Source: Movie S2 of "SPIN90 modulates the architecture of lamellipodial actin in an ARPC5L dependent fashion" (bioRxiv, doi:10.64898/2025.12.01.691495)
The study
The authors use purified proteins and mouse B16-F1 melanoma cells, which form large lamellipodia, to ask how SPIN90, an activator of the actin nucleator Arp2/3, works with different versions of that complex.

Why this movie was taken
It is part of the description of where SPIN90 is found in live cells. The B16 cell, on laminin, overexpresses Ruby-SPIN90-Nter (magenta), a truncated SPIN90 lacking the C-terminal region that binds Arp2/3, and GFP (green), an internal control that marks cell volume. Left: merge of both channels, with a yellow box on part of the cell edge. Right: enlarged single-channel views, apparently of the boxed region turned level, Ruby-SPIN90-Nter above and GFP below, in inverted intensity (darker means more signal). Imaged by instant structured illumination microscopy, one frame per second; the printed clock runs from 00:00 to 00:11. Scale bars are drawn but their length is not given in the text available.

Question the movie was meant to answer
How is SPIN90 without its Arp2/3-binding region distributed in the cell over time, compared with the GFP volume marker?

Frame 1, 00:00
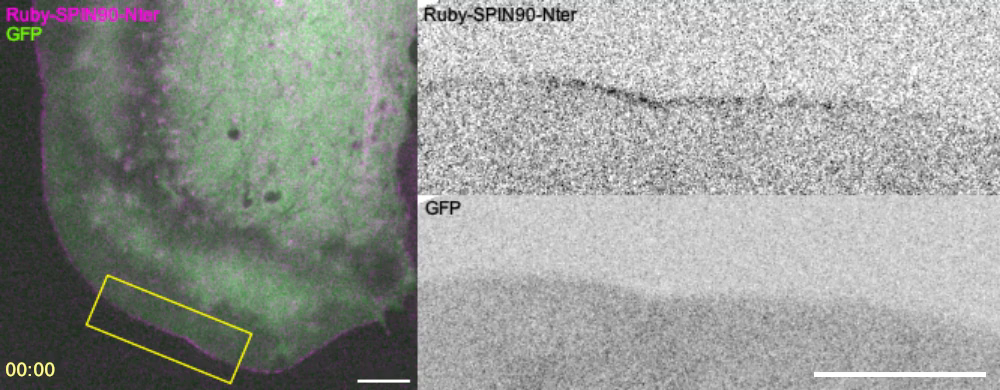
The B16-F1 cell has spread a broad, thin lamellipodium over laminin, and truncated SPIN90 is already concentrated at its outermost rim. In such lamellipodia, actin filaments polymerise against the front membrane and push it outward. Arp2/3, switched on there mainly by the WAVE complex, branches new filaments from existing ones. SPIN90 activates Arp2/3 differently: through its C-terminal region it lets the complex start a linear filament without a mother filament, which can seed a branched network. Ruby-SPIN90-Nter lacks that region but keeps the N-terminal part, whose SH3 domain and proline-rich sequence are implicated in SPIN90 localisation and Nck binding (PMC12618257). The movie therefore asks whether SPIN90 needs Arp2/3 binding to find its place.

At this first time point, Ruby-SPIN90-Nter forms a narrow, patchy line along the edge, densest where the boxed margin bends inward. GFP simply fills the cytoplasm and falls off at the same boundary with no matching line, so extra cell thickness is unlikely to explain the enrichment; soluble GFP cannot, however, report membrane seen edge-on. Partners at the membrane or filament tips probably hold the fragment there. Puncta behind the lamellipodium carry Ruby-SPIN90-Nter, but many also show GFP, so they may be small thicker or cytoplasm-filled structures rather than SPIN90 vesicles. One frame cannot show whether the edge is advancing or how stable the recruitment is.

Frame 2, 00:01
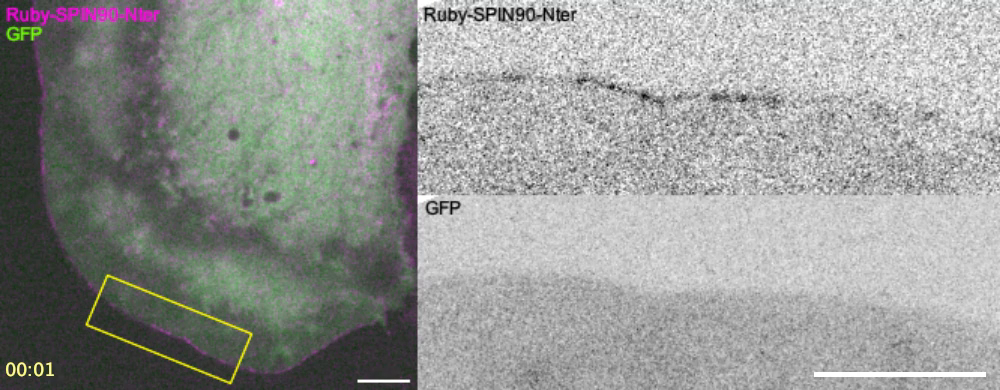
The lamellipodium has probably pushed forward slightly in this second, and truncated SPIN90 stayed with the advancing rim. The Ruby-SPIN90-Nter line lies a little farther out along most of the boxed margin, and the GFP boundary appears to shift the same way, most clearly just beyond the inward bend. The step is small, so later frames must confirm steady protrusion.

Two dense SPIN90 spots on the sloping flank of the bend seem to persist and move outward with the edge. If the fragment were fixed to the actin network it would tend to fall behind the membrane, because lamellipodial actin typically flows rearward as filaments grow at the front. Its position therefore fits tethering to the membrane or to proteins at growing filament tips, without needing its Arp2/3-binding region.

SPIN90 patches beyond the bend look denser now, which could be local recruitment or noise in this weak signal. GFP still shows no matching rim.

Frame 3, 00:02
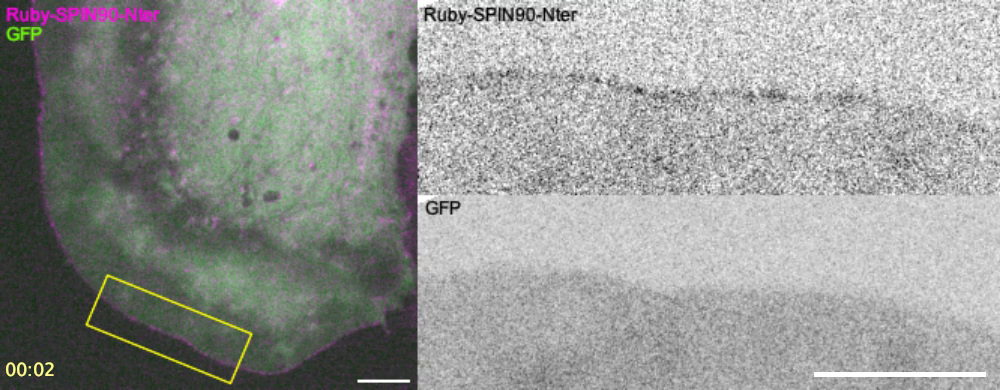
The lamellipodium keeps protruding, and truncated SPIN90 stays at its front. The Ruby-SPIN90-Nter line and the GFP boundary both step slightly outward again, while the round dark inclusions deeper in the cell stay put, so whole-cell drift is an unlikely cause. Two small steps in the same direction strengthen the case for protrusion, presumably driven by actin polymerisation.

Along the rim, the fragment's distribution changes faster than the edge's shape. Beyond the bend, the strong patches nearest it fade, one farther along appears to remain, and another emerges beyond that. On the flank, only one dense spot is now clear, so the earlier idea that two spots travel stably with the edge looks less secure. SPIN90 may be exchanging rapidly with the cytoplasm, or its binding sites may be rearranging, but noise could produce part of this patchiness. GFP still shows no matching rim, which again argues against a volume effect.

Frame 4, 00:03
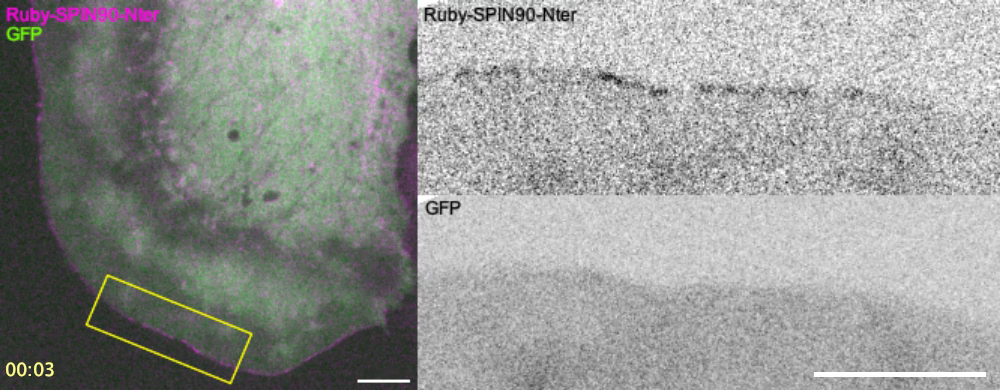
The lamellipodium keeps advancing along the whole boxed margin, while truncated SPIN90 shows a short break in its rim. The Ruby-SPIN90-Nter line steps outward on the flank of the bend, at its base and beyond it by similar amounts, about 2% of the inset scale bar. The GFP boundary dips a little more sharply at the base, where its own step looks slightly smaller, but that difference is within the uncertainty of locating the edge. Actin-driven pushing has therefore not clearly slackened anywhere.

Just beyond the base of the bend the SPIN90 line has a short gap where its enrichment disappears, with dense patches on the flank and at the base, and a more continuous row farther on. Membrane-associated partners may be sparse in the gap, or the edge may be tilted out of focus; one frame of noisy signal cannot decide. The single flank spot seen a second ago has no clear match: one patch now lies up the flank and another nearer the base, which fits redistribution or exchange better than a fixed cluster. GFP shows no comparable breaks or patches, so cytoplasmic volume does not explain them.

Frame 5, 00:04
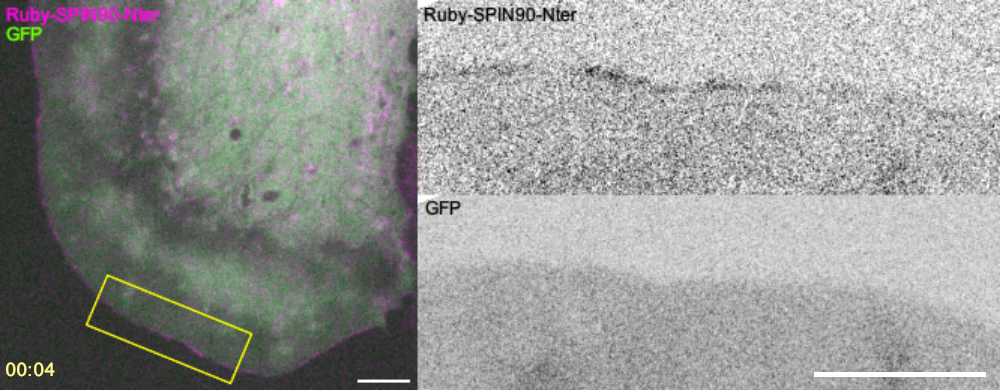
The lamellipodium keeps protruding all along the boxed margin, including the base of the bend. The Ruby-SPIN90-Nter line and the GFP boundary both advance there, and the small dip in the GFP outline looks shallower. Steps of similar average size second after second fit steady actin assembly against the membrane rather than a local stop and restart.

Truncated SPIN90 redistributes along the moving rim. Its dense flank patch is now a longer, weaker streak running down toward the base of the bend, the gap beside it is less distinct, and the row just beyond stays visible. Farther along, the patches fade almost into the noise although GFP shows the margin still in place. Fragment density therefore varies without an obvious loss of the edge, consistent with exchange or changing binding sites, though focus and noise could contribute.

Behind the edge, a diffuse SPIN90 patch coincides with denser GFP, so it probably reflects local cytoplasmic volume. The rim still has no such GFP counterpart.

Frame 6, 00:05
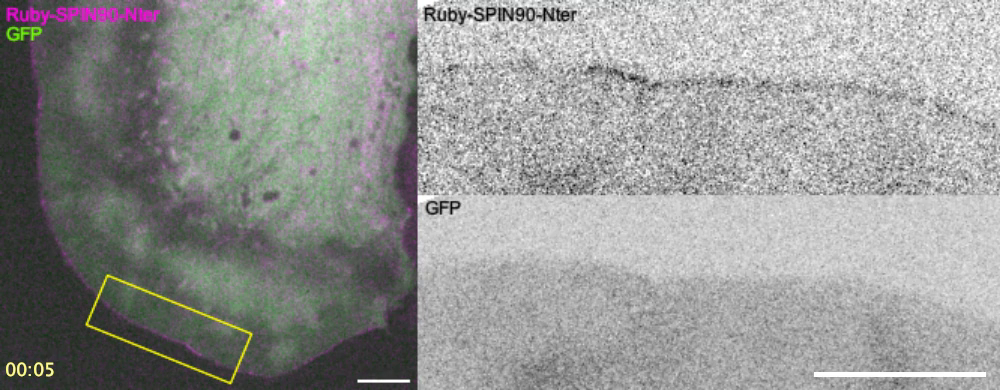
The lamellipodium keeps advancing, and truncated SPIN90 now lines its front more continuously. The Ruby-SPIN90-Nter line and the GFP boundary both step slightly outward, including at the base of the bend, presumably as actin filaments grow against the membrane.

The fragment is visible again along the far margin where it had nearly vanished a second ago, now as a thin line following the edge as it curves away. Its binding sites there were therefore probably not lost for long. Rapid exchange with the cytoplasm could refill them within a second, but a small focus change or noise could also explain the return. By contrast, the dense streak on the flank persists and runs unbroken into the base of the bend, so enrichment at this bend outlasts the smaller patches, even if individual molecules turn over.

GFP again shows no rim, so the restored line is not simply extra cytoplasmic volume.

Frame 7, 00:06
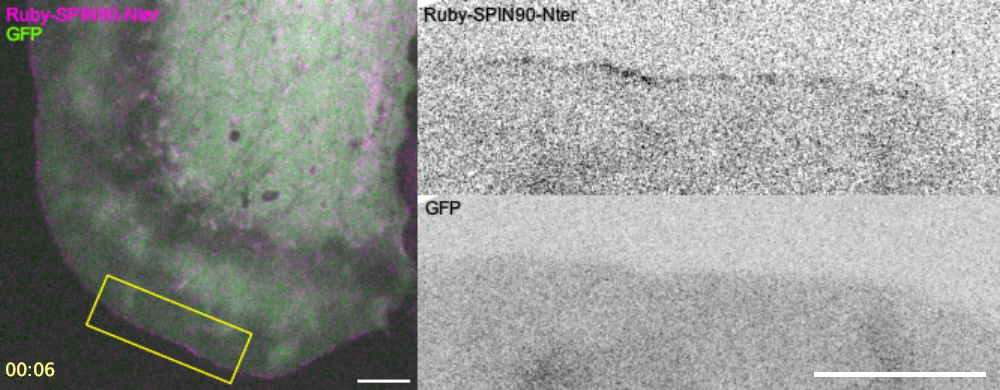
The lamellipodium keeps protruding, and truncated SPIN90 moves outward with its front for another second. The Ruby-SPIN90-Nter line advances slightly on both sides of the notch and at its base, with a similar GFP shift, while the inclusions deeper in the cell stay put. The whole boxed margin is therefore probably still being pushed by actin growth, and the notch persists as a shallow bend that travels with it.

The fragment remains densest on the flank running into the notch, though its upper end has thinned and the strongest signal lies nearer the base. This supports a lasting local enrichment whose internal pattern keeps changing. The line on the far margin has faded again, so its return a second ago is weaker evidence for rapid refilling than I suggested; noise or focus may explain it.

Behind that margin, a faint SPIN90 haze now matches a denser GFP patch, as expected for cytoplasmic volume. The rim still has no such GFP match.

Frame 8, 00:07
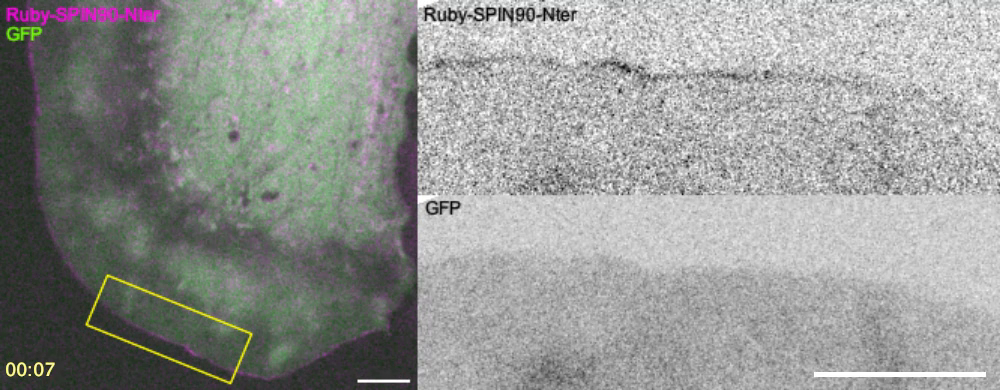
The lamellipodium keeps pushing forward along the whole boxed margin, while truncated SPIN90 shifts within its rim. The Ruby-SPIN90-Nter line moves outward before the bend, on the flank, at its base and just beyond it, and the GFP boundary shifts with it by similar amounts, so actin-driven protrusion looks fairly even along this stretch.

The fragment's densest signal now sits high on the flank, whereas a second ago it lay nearer the base of the bend, where the line is now weaker. The bend thus remains a favoured site, but no single cluster inside it lasts. Exchange with the cytoplasm or rearranging membrane partners could explain this, though noise limits tracking of individual patches.

Beyond the bend, SPIN90 forms a more continuous line. GFP remains smooth up to the boundary, so this enrichment still does not follow cytoplasmic volume and evidently does not require SPIN90's Arp2/3-binding region.

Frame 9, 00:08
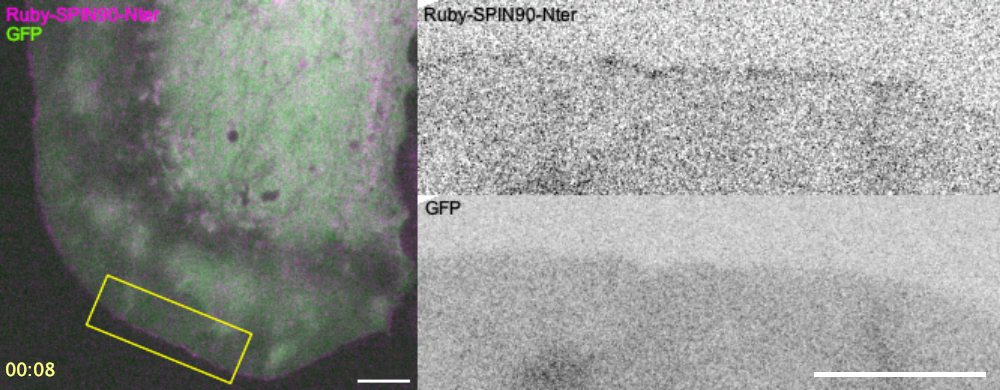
Truncated SPIN90 looks sparser along much of the boxed rim, although the lamellipodium goes on advancing. The GFP boundary steps outward again, by about 1-2% of the inset scale bar, so actin still appears to push the membrane. The Ruby-SPIN90-Nter line before the bend fades into the noise, and the dense streak on the flank is reduced to one spot near its top and another at the base. A patchy row remains beyond the bend. Even so, the bend is still denser than its neighbours.

The cause is unclear. Fine structure deeper in the cell is no softer than a second ago, which gives no support to a loss of focus across the cell, though a slight lift of the thin edge cannot be excluded. The weak signal also fluctuates from one exposure to the next, and local exchange with the cytoplasm could contribute. I would therefore not read this fading as loss of binding unless it persists.

Behind the edge, the SPIN90 haze and its matching GFP patch are much as they were a second ago. The surviving rim patches still have no GFP counterpart.

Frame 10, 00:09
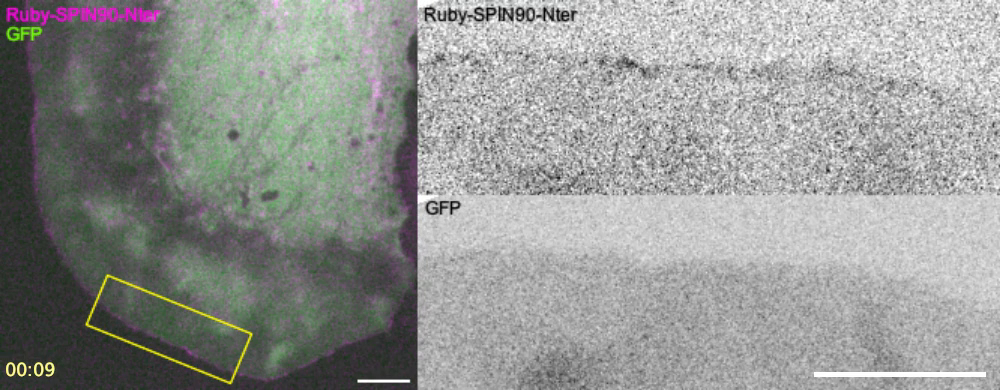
Truncated SPIN90 is slightly denser again along the front, mainly on the flank of the bend, but the rim has not fully recovered from its dimming a second ago. The Ruby-SPIN90-Nter line shows patches before the bend, a rebuilt dense streak on the flank running toward the base, and a thin line on the far margin as it curves away. Outside the flank these gains are small enough to be noise. Fine structure deeper in the cell has not changed clearly, so a focus change is not needed to explain them; exchange with the cytoplasm and noise both remain possible.

The lamellipodium also keeps creeping outward, with the GFP boundary stepping forward by a similar amount on both sides of the bend and at its base, presumably as actin grows against the membrane. The flank has regained enrichment after several fluctuations, so this bend looks like a favoured binding site even though its individual patches do not last. GFP still ends smoothly without a rim, so the line does not reflect extra cytoplasmic volume.

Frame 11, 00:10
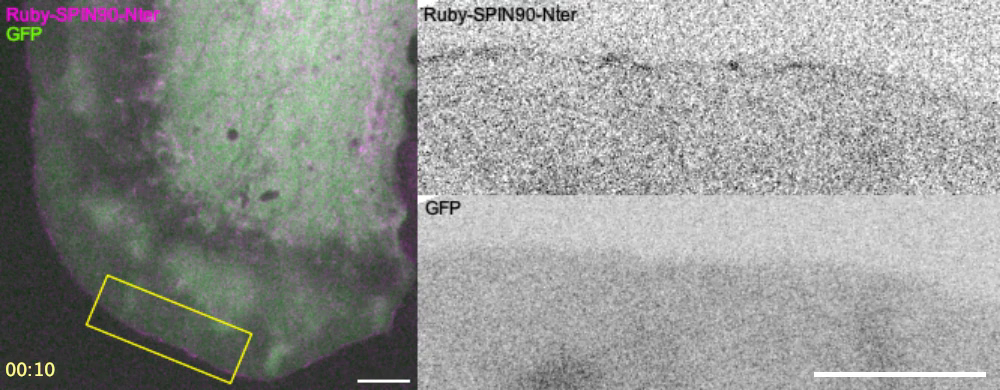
The lamellipodium creeps outward again, and truncated SPIN90 stays at its front while its densest sites change. The Ruby-SPIN90-Nter line advances slightly before the bend and beyond it, and the GFP boundary makes a smaller shift in the same direction, as expected if actin growth is still pushing the membrane.

The dense flank streak has thinned to weaker patches. A compact SPIN90 spot now stands out just beyond the bend, followed by a more continuous line farther along, and the rim before the bend is also better connected. Because some stretches strengthen while the flank weakens, a uniform focus change does not explain this well. Local exchange or rearranging membrane partners is plausible, though noise still limits the reading. Averaged over its length, the bend still carries more fragment than the margin on either side, so it remains a favoured site even though the contrast varies from second to second.

GFP has no matching spot or rim, so local volume does not explain them.

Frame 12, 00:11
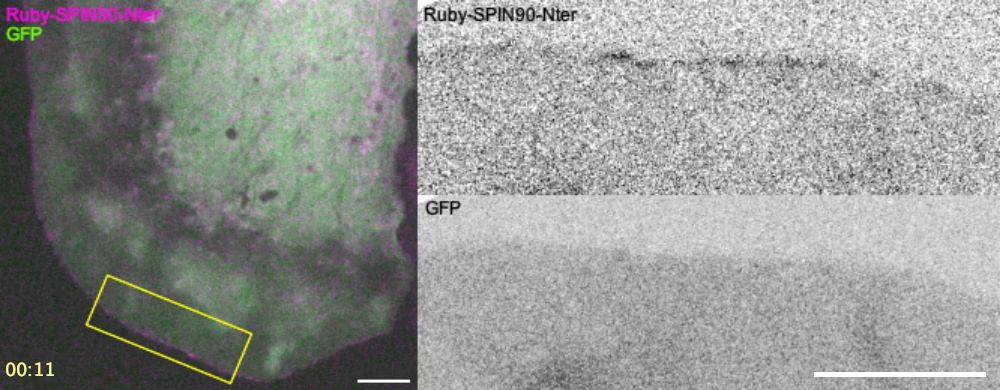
The lamellipodium creeps outward for one more second, and truncated SPIN90 stays at its front. The Ruby-SPIN90-Nter line and the GFP boundary both sit slightly farther out, before the bend and beyond it. The compact spot seen just beyond the bend a second ago is still at the same place on the moving edge, now within a row of patches, so this cluster kept pace with the membrane for at least a second. A dense patch returns on the flank while the rim before the bend fades somewhat. Opposite changes in neighbouring stretches fit local exchange or shifting membrane partners, though noise prevents tracking most clusters.

Over the 11 seconds, the fragment has kept pace with a steadily protruding edge, presumably driven by actin, while GFP never formed a rim. SPIN90's N-terminal part therefore appears sufficient for leading-edge enrichment without its own Arp2/3-binding region. The movie does not identify its partner there, or show whether full-length SPIN90 would accumulate more strongly or whether the fragment affects protrusion.

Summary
Lamellipodia advance as actin filaments, many branched by Arp2/3, grow against the front membrane. SPIN90 activates Arp2/3 through its C-terminal region to start linear filaments; the fragment here lacks that region. At 00:00 Ruby-SPIN90-Nter already forms a thin, patchy line at the outermost rim of the B16-F1 cell, and GFP fills the cytoplasm up to that rim. Through 00:11 the boxed edge advances steadily by roughly a fifth of the inset scale bar, about 2% of the bar each second, while inclusions in the cell body barely move, so this is protrusion, presumably actin-driven. The fragment stays at the front throughout. No stretch clearly stalls; the margin at and beyond the inward bend advances slightly faster than the margin before it, so the bend loses roughly a third of its depth. Most SPIN90 patches change within a second or so, but the bend stays enriched. The dimming at 00:08 had only partly recovered by 00:09; sharpness deeper in the cell does not show that focus caused it. This behaviour fits tethering to membrane or filament-tip partners, with possible exchange, better than attachment to rearward-flowing actin.

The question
SPIN90 without its Arp2/3-binding region is enriched in a narrow, discontinuous line at the leading edge and follows that edge as it advances. GFP fills the cytoplasm without forming a rim, so cell volume does not explain the line; membrane seen edge-on is not controlled for. Frames 00:00, 00:03, 00:06 and 00:11 show this best; 00:08 is the weakest. Behind the edge, diffuse fragment often matches GFP, as freely dispersed protein would. The movie answers the localisation question clearly for this cell over 11 seconds. It only partly answers how stable the enrichment is, because noise limits tracking. It cannot compare strength with full-length SPIN90 or exclude help from endogenous SPIN90. In the study's companion movies with ArpC5L, full-length SPIN90 also forms speckles in a band behind the edge, whereas this fragment is mainly a thin rim there too, as expected if Arp2/3 binding carries SPIN90 into the network.

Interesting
1. The fragment is patchy along the rim and densest on average at the bend in every frame, often about twice as enriched as its neighbours. Its partners may cluster, or it may favour curved membrane. The enrichment at this bend is fairly certain, a general curvature preference is not, because there is only one such bend. Image it with WAVE, VASP or IRSp53 markers, correlate density with curvature and edge speed, and use FRAP or single-molecule imaging to measure exchange.

2. Puncta near the inner border of the GFP-poor zone behind the lamellipodium carry Ruby-SPIN90-Nter, but many also show GFP. They may be small thicker or cytoplasm-filled structures, so this movie is weak evidence that SPIN90 marks endocytic vesicles, although SPIN90 has been found with EGF on EEA1-positive endosomes (PMC3858329). The puncta are clear, their identity unknown. Test with endosome and clathrin markers, a membrane dye, and endogenous tagging.

3. Denser GFP patches, partly shared by the fragment, stay roughly in place behind the advancing edge from 00:03 to 00:11. They may be locally thicker or lifted lamellipodium. I am moderately sure they reflect volume, but focus could contribute. Test with z-stacks, a membrane marker and an adhesion marker.

